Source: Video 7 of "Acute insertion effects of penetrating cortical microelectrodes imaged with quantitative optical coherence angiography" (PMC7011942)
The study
The authors push silicon microelectrodes in discrete steps into the motor cortex of isoflurane-anaesthetised wild-type (C57BL/6J) mice, beneath a glass window, and image tissue, vessels and blood flow with label-free optical coherence tomography.

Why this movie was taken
It is an example of capillary velocimetry with a 4-shank electrode (shanks 50 µm wide, 100 µm spacing, inserted at about 14 to 17 degrees). Columns, left to right: reflectance, angiogram (bright where blood cells move), flow map (colour-coded velocity, nominally 0 to 0.8 mm/s; larger vessels largely exceed this range). Rows, top to bottom: 0-100, 100-300 and 300-500 µm below the window. Each panel is a depth projection of a scan of about 1 x 2 mm. The first frame appears to be baseline and later frames insertion steps; which steps is unsure. Imaging took about 30 min per step. No clock or scale bar.

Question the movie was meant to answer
Do perfused vessels and capillary flow differ between baseline and electrode insertion, and does this depend on depth?

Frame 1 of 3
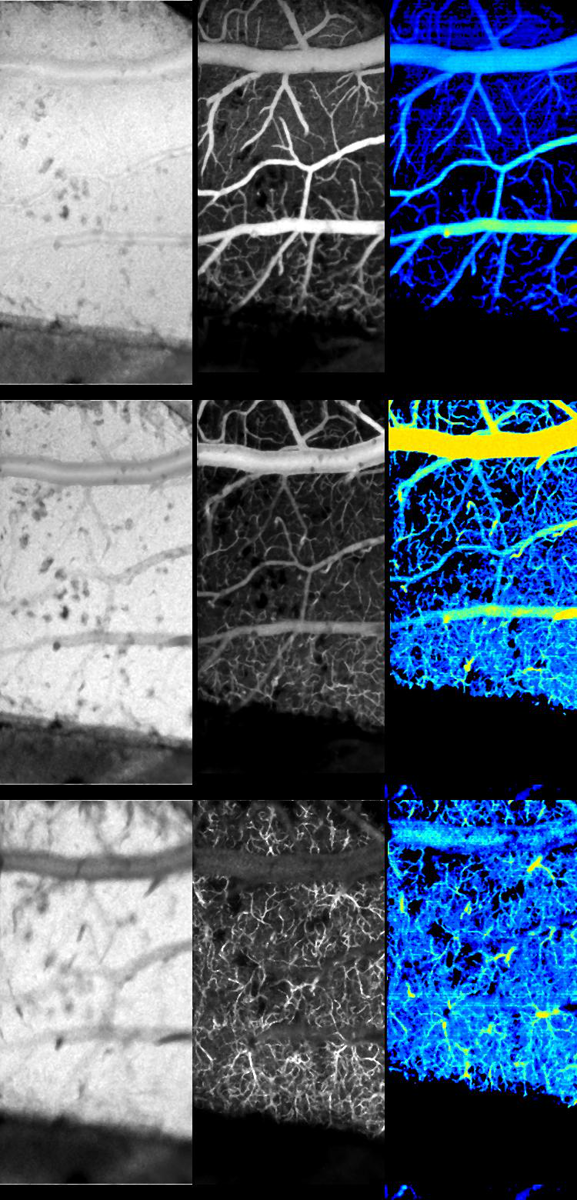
The cortex is fed from its surface inward: pial arteries branch over the brain, penetrating arterioles dive from them into a capillary mesh where oxygen and nutrients reach neurons and glia, and venules carry blood back up to pial veins. Moving red cells supply the angiogram's contrast, so it reports perfused vessels rather than vessel walls, and a stalled capillary would vanish even if intact.

This network is perfused throughout and no shank is visible, fitting a baseline. In the top 100 µm, two large pial vessels cross the field with smaller branches between them; shape alone does not tell artery from vein. The capillary mesh thickens below, and at 300-500 µm it dominates, with star-like clusters where fine branches converge on faster-flowing trunks, probably penetrating arterioles or ascending venules. The broad bands persisting at that depth are largely shadows and signal tails of the pial vessels, and gaps in the deep flow map need not be unperfused tissue. Pial velocities largely exceed the method's range, so the capillaries are the informative part.

Insertion will compress, displace or tear this mesh. The test is whether capillaries near the shanks lose moving cells or change speed, and at which depths.

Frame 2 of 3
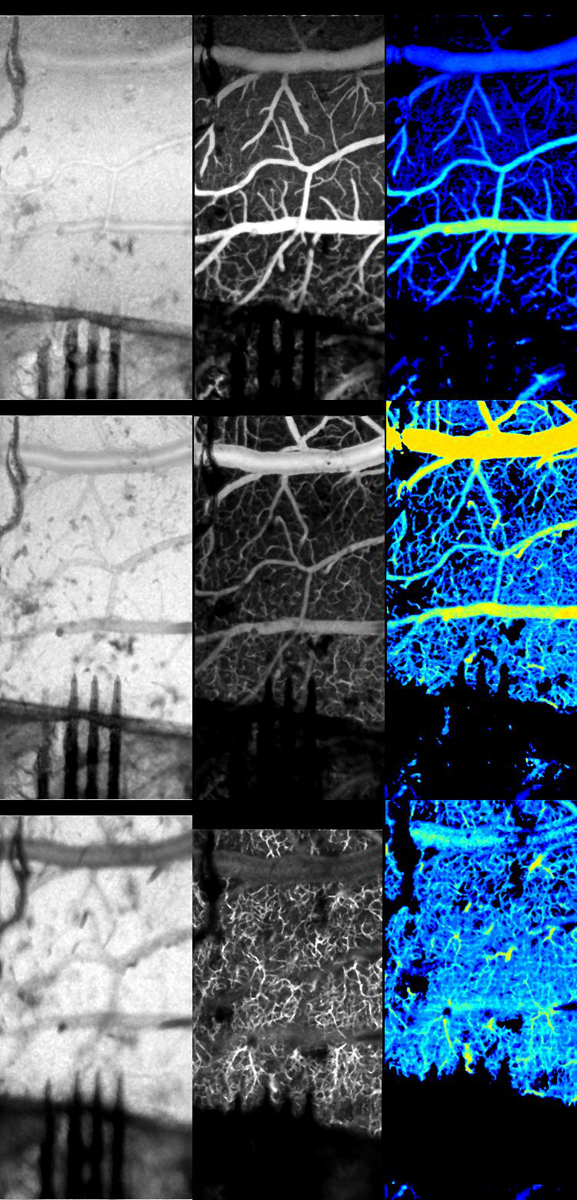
The cortex now holds the electrode: four shanks have crossed under the window edge, their tips about 0.2 mm past it and about 0.2 mm short of the lower pial vessel. Each probably pushes aside or cuts capillaries along its track, but silicon also shadows the tissue beneath it, so the dark strips do not measure lost perfusion.

Beyond the tips, the network holds. The pial branching pattern is preserved, and the 300-500 µm mesh just ahead of the tips carries moving cells as densely as before, with no halo of stalled capillaries. Any early perfusion loss therefore seems confined to the tracks and the narrow lanes between them, or hidden there.

The upper pial vessel looks cut at one end, but a branching dark object lies over it with the same outline at all depths, suggesting shadow rather than occlusion. Side branches that fade in the top layer remain perfused at 100-300 µm, so the cortex has probably tilted relative to the depth slabs. In the top layer the upper vessel's apparent speed drops while the lower vessel's rises, which a tilt could produce, so I would not infer a flow response.

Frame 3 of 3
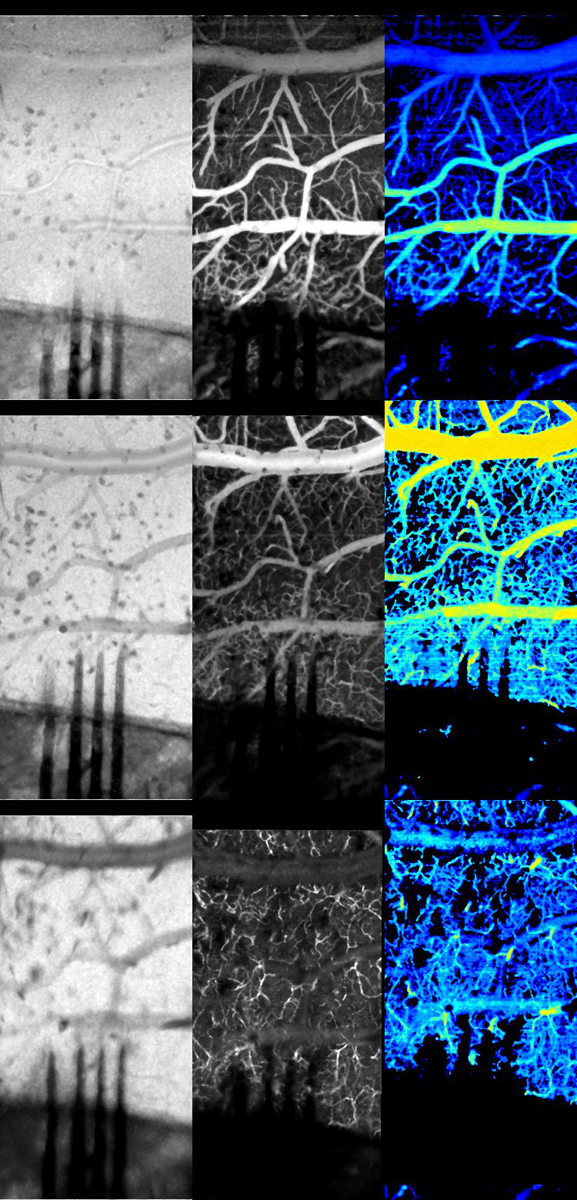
The cortex now carries a sparser detectable capillary flow at depth as the shanks advance by roughly 0.1 mm, to within about 0.1 mm of the lower pial vessel. At 300-500 µm, flow-map coverage ahead of the shanks falls from about 91% to 82%, while several fast trunks persist in place. The loss is steepest on the tracks and in the lanes between shanks. Compressed or severed capillaries could stall red cells there, but those lanes also darken in reflectance, so shadow explains at least part of it.

The deep thinning also reaches tissue far from the tips, where reflectance is unchanged, yet the mesh on one side of the shanks stays almost fully covered. This patchiness does not look like a simple halo spreading from the electrode.

The shallower cortex changes the other way. Capillaries at 100-300 µm keep or slightly gain detectable flow and read about 30% faster on the colour scale, and a capillary mesh appears in the top 100 µm between the lower vessel and the window edge. Blood could be redistributed toward the surface, but cortex rising toward the window, or a shallower focus, seems at least as likely.

The pial network stays perfused, and the upper vessel is continuous again now the overlying object has gone, supporting shadow. The change therefore depends on depth, but true capillary loss is unproven.

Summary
Pial arteries supply this cortex, penetrating arterioles carry blood down into a capillary mesh where exchange takes place, and venules return it to the surface. The signal comes from moving blood cells, so the maps show perfusion rather than vessel walls. The movie has no clock. Each step took about 30 min to image, but the intervals between frames are unknown.

In frame 1, probably baseline, the whole network is perfused and the mesh dominates at 300-500 µm. By frame 2, four shanks have crossed under the window edge, with tips about 0.2 mm past it. The pial branches keep their pattern, and the deep mesh ahead of the tips still carries moving cells. By frame 3, the shanks are within about 0.1 mm of the lower pial vessel, which stays perfused. Many fine branches at 300-500 µm lose detectable flow, most on and between the shanks but also far away, while several fast trunks persist. Capillaries at 100-300 µm instead keep their coverage and read faster, and more fine branches appear in the top 100 µm, so the cortex has probably shifted relative to the depth slabs.

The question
The movie answers this partly. Detectable capillary flow differs little between frames 1 and 2 beyond the shank tracks. In frame 3 the change depends on depth and reverses direction: ahead of the shanks, flow-map coverage at 300-500 µm falls from about 91% to 82%, while at 100-300 µm it rises slightly and apparent speed increases by about 30% on the colour scale. Deep apparent speed falls back to near its frame 1 value. Shadow explains at least part of the loss between the shanks, because reflectance falls there too. Farther away reflectance holds, so a depth or focus shift, or a real flow change, is needed. In a single-shank animal of the same study, deep coverage fell by a similar amount at one step and recovered at the next. True capillary loss is therefore unproven, and one animal cannot separate insertion from time under anaesthesia. Pial speeds largely exceed the method's range.

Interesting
1. Fine branches vanish at depth in frame 3 while fast trunks in the same tissue persist. Narrow capillaries may stall first under pressure, but weak signals also disappear first, so my confidence is low. Two-photon imaging with a plasma dye, matched to the same tissue depth, would separate stalled vessels from missed ones.

2. Deep thinning extends well beyond the shanks but spares one flank, while flow above it reads faster. Electrode insertion can set off spreading depolarisation with a reduced blood volume that, in wild-type mice, had recovered by about 35 min (PMC8752088). That, raised tissue pressure or systemic drift could act this widely, though opposite changes at two depths make an imaging cause at least as likely. Cortical DC recording, blood pressure monitoring and a time-matched sham without insertion would help decide.

3. Apparent speed in the lower pial vessel steps up at nearly the same point in all frames, above a deep star-like cluster. A penetrating vessel may join there: a venule adding blood or an arteriole taking it away. I am moderately confident of a junction, but not of its type. Tracing the vessel through the volume and measuring Doppler direction would test this.

